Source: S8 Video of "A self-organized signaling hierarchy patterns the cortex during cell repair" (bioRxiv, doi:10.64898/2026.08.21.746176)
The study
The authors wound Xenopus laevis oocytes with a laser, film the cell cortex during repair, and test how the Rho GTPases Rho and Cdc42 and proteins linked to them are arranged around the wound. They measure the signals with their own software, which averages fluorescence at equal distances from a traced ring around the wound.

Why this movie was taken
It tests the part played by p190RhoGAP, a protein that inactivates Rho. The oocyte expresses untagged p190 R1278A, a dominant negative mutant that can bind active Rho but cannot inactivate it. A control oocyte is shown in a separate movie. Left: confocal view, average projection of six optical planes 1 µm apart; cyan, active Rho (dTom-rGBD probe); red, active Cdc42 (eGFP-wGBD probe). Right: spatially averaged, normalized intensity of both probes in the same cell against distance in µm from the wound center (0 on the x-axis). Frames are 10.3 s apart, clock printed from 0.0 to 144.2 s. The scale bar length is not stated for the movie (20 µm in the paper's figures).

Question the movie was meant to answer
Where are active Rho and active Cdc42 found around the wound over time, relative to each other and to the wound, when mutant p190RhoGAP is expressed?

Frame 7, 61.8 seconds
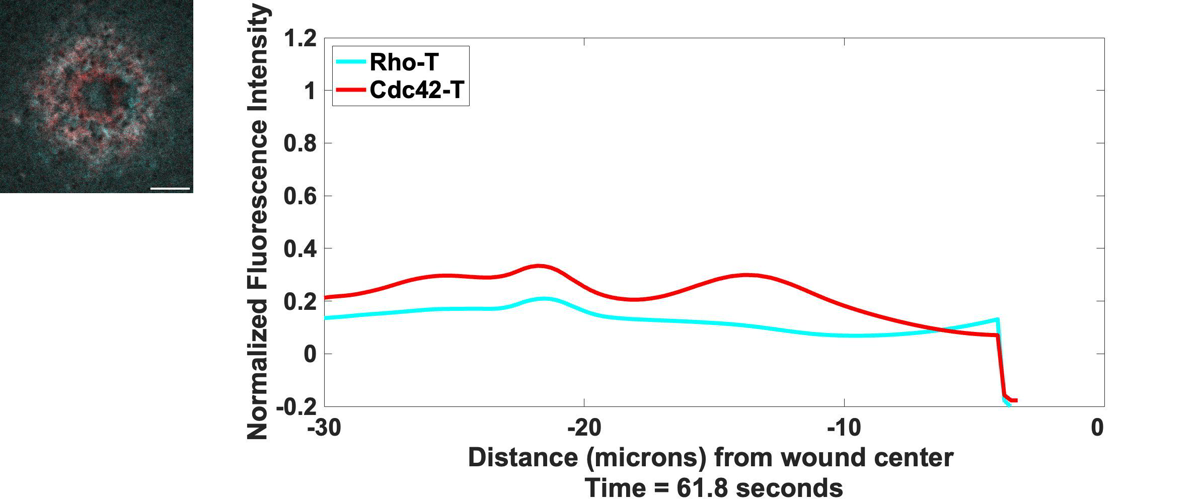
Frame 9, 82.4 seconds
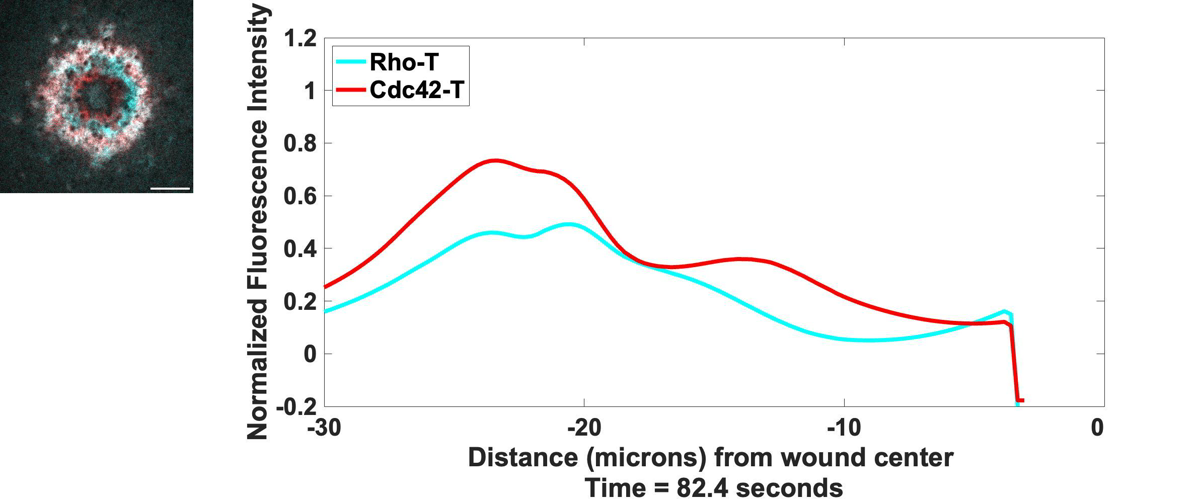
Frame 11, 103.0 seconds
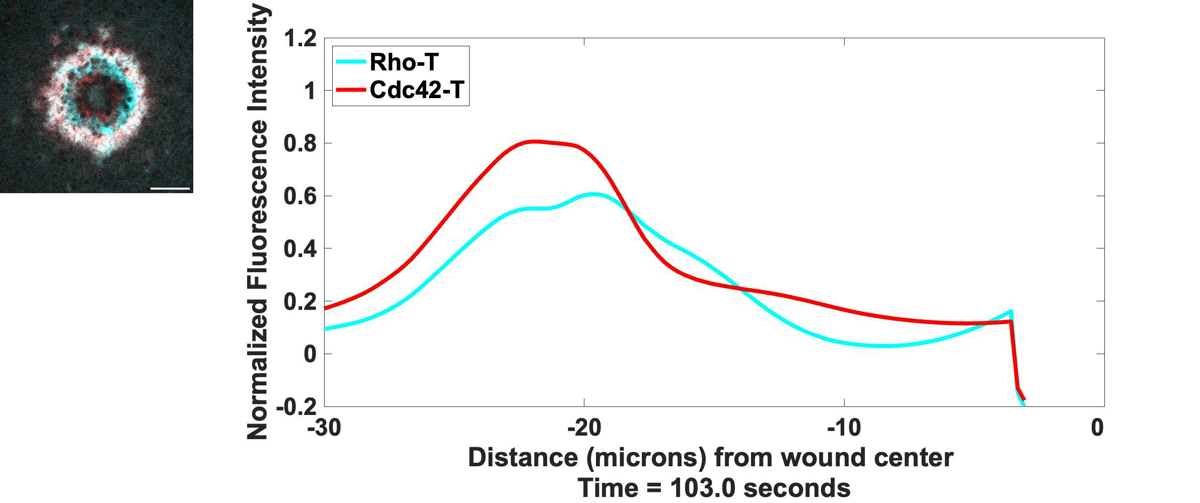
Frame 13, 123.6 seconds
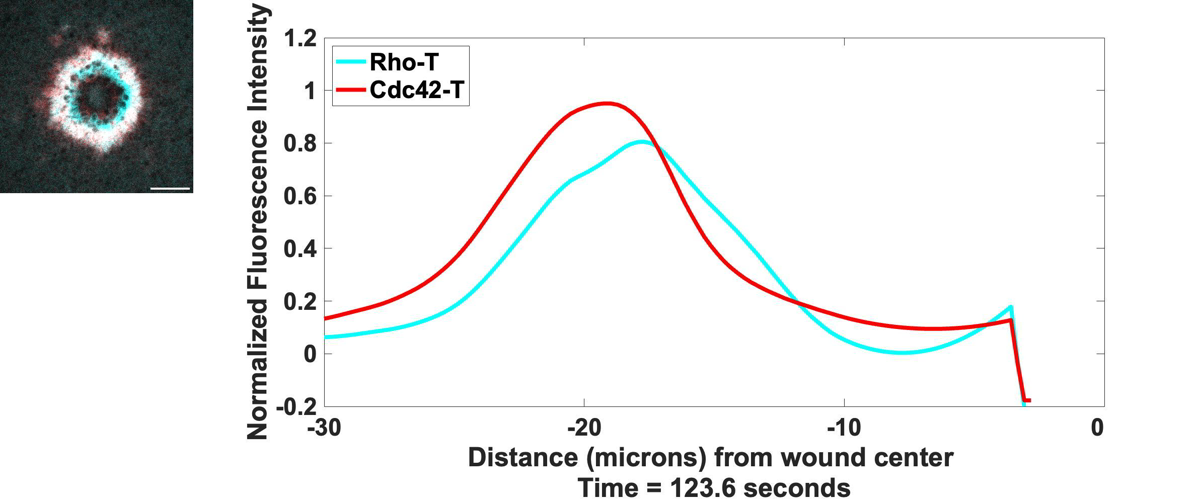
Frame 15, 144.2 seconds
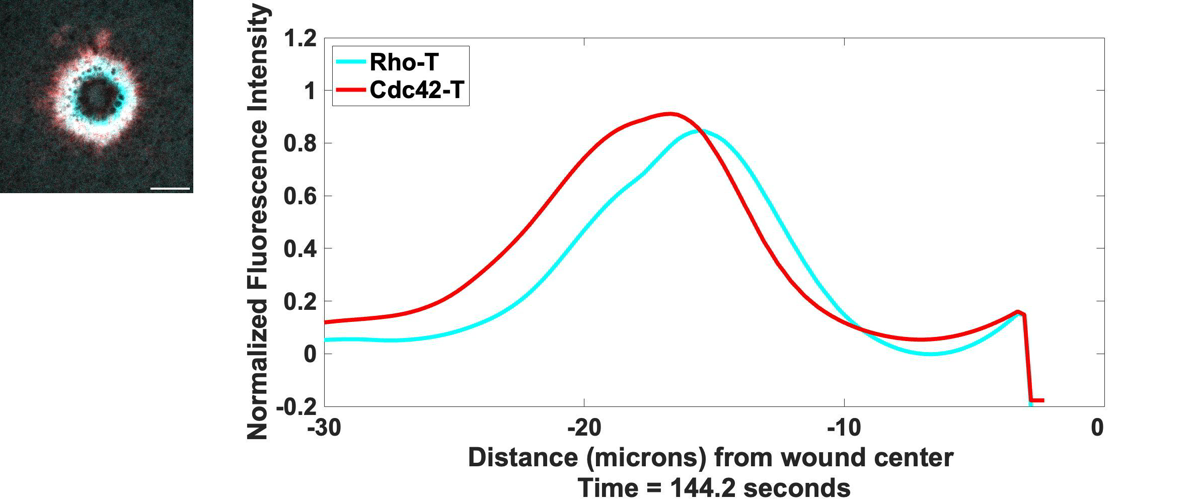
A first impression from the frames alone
A nearly constant Rho-Cdc42 offset hides two opposite changes: the rear edges separate while the front edges converge. Read by eye at half of each band's own maximum, the outer flanks almost coincide at 82.4 s (about 28 µm for both) but are about 2 µm apart at 144.2 s (Cdc42 near 22.4, Rho near 20.4). The inner flanks start about 3 µm apart (Cdc42 near 18, Rho near 15) and end only about 1.3 µm apart. The average offset of about 1.6 µm in my notes therefore masks a reorganization. Rho is being cleared from the rear of the Cdc42 zone despite p190 R1278A. Meanwhile the Cdc42 front advances over cortex behind a Rho front that barely moves until about 103 s. Rear Rho inactivation looks late or slow rather than absent, with residual p190, other Rho GAPs or flow as candidates. Part of the final overlap may come from Cdc42 entering the Rho zone, not only from Rho persisting in the Cdc42 zone. The causes are inference.

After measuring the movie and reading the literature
Rho band narrows inside a steadier Cdc42 band
In one frog egg with mutant p190, the active-Rho band around the wound narrows as it moves inward with the Cdc42 band, so the outer edges part and the inner edges approach; the outer-edge change also appears, sooner and larger, in both untreated eggs filmed (2 of 2), and the inner-edge change clearly in one of them.

When an oocyte cortex is wounded, active Rho and active Cdc42 form nested bands that move inward. With mutant p190, Rho spreads into the Cdc42 band. The first reader saw the rear edges of the bands separate and the front edges converge.

What would prove this a mutant effect is missing or came out against it. There is one mutant movie. The rear trend appears in 2 of 2 controls, which meets the reader's own refutation condition at the rear. Absolute Rho at the moving Cdc42 rear edge is flat (0.23 to 0.21), and edge gaps at fixed levels change little. Flow and other GAPs were not tested.

The numbers themselves hold. Half-height curves give an outer gap of 0.24 rising to 2.02 µm and an inner gap of 3.15 falling to 1.24 µm between 82 and 144 s. My own averages of the micrograph agree, as do sector medians. The front half is weaker: it vanishes at 80% of maximum and reverses early at 30%.

The two opposite changes are one. The midpoint gap stays at 1.5-1.8 µm while Rho narrows from 12.9 to 8.4 µm and Cdc42 stays at 8-10 µm. A narrowing band inside a steadier one must part from it on one side and approach it on the other.

Controls do this sooner and further at the rear. In S1 the outer gap goes from 0.74 to 4.92 µm and the inner from 3.50 to 1.95. In S7 the outer gap reaches about 4.5 µm; the inner falls in the image but is flat in the plot.

Rho does decline relative to Cdc42 at the rear (0.64 to 0.45). Among patches outside the ring chosen by rule, Rho fell by a larger fraction than Cdc42 in 8 of 8, but only 2 of 8 kept Cdc42 while clearly losing Rho; S7 patches show the looser trend too. In S1, bright Cdc42 patches lack Rho from the start. Late rather than absent Rho loss fits, but rests on single cells; the GAP responsible is inference.

The source paper plots the ingredients: steady distance after 20 s (S6H) and narrowing Rho (S6J) in 15 mutant and 11 control cells, and both widths in 14 controls (Fig 1I). It does not separate the edges. Golding et al. 2019 describe trailing-edge Rho loss and place RhoGAPs 1/8 there.

Verdict: a real measurement, but a re-description of normal Rho-band sharpening, slower and less complete in this mutant cell.

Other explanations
1. Half-height metric only (a growing front Rho peak moves the threshold): about 15% as the full account, and surely part of it. For: flat absolute rear Rho, little change at fixed levels. Against: Rho/Cdc42 falls at the rear and in 8 of 8 patches.
2. Cortical flow as main cause: about 15%, overlapping with the above. For: several patches move inward 2-4 µm in 62 s. Against: the left patch moved 1.6 µm at most, with Rho 78 to 21 and Cdc42 79 to 61. Flow was not blocked, so untested.
3. Averaging, baseline or clipping artefact: under 10%. Against: image profiles and sector medians agree. The inner trend is the weaker half.
4. Bleaching or bleed-through: under 5% for the patches. Far background is steady near 11 and ring Rho rises; bleed-through would not let Rho fall with Cdc42 stable.
5. Cdc42 front invades the Rho zone: partial. For: Cdc42 inner edge moves 18.2 to 13.3 µm, Rho 15.0 to 12.0. Against: Cdc42 at the Rho inner edge falls 0.35 to 0.27, through loss of the early inner pool.
6. Mutant-specific reorganisation: under 5%; controls do the same at the rear.

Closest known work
PMC6910828 (Golding et al. 2019 eLife), passages opened: same oocyte wound system; Rho activity is preferentially lost at the trailing edge of its zone (citing Burkel 2012), RhoGAPs 1/8 act there (citing Davenport 2016), and the Rho zone is shaped by inactivation. Same: trailing Rho loss with a GAP other than p190 proposed. Differs: no p190 R1278A and, in the passages read, no four-edge measurement. Left as new: only the edge decomposition in one mutant cell, and Rho loss from outlying patches in that cell.
Not opened: Burkel 2012 and Benink & Bement 2005 (ids tried from memory were not in the open collection); Vaughan 2011 (Abr) and Moe 2021 not found by search. Other hits concerned other systems.

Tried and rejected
Mutant-specific edge reorganisation: rejected for the rear by 2 of 2 controls. Averaging artefact: rejected. Absolute clearing at the moving rear edge: not found. My first patch result used three hand-picked patches; a rule-based count cut the strict cases to 2 of 8 and found the same looser trend in S7. Uniform bleaching: rejected. Failed fits (S7 frame 15 image; S1 frames 9-10 and 26-28) not used; S1 frame 25 (late centre shift) also excluded.

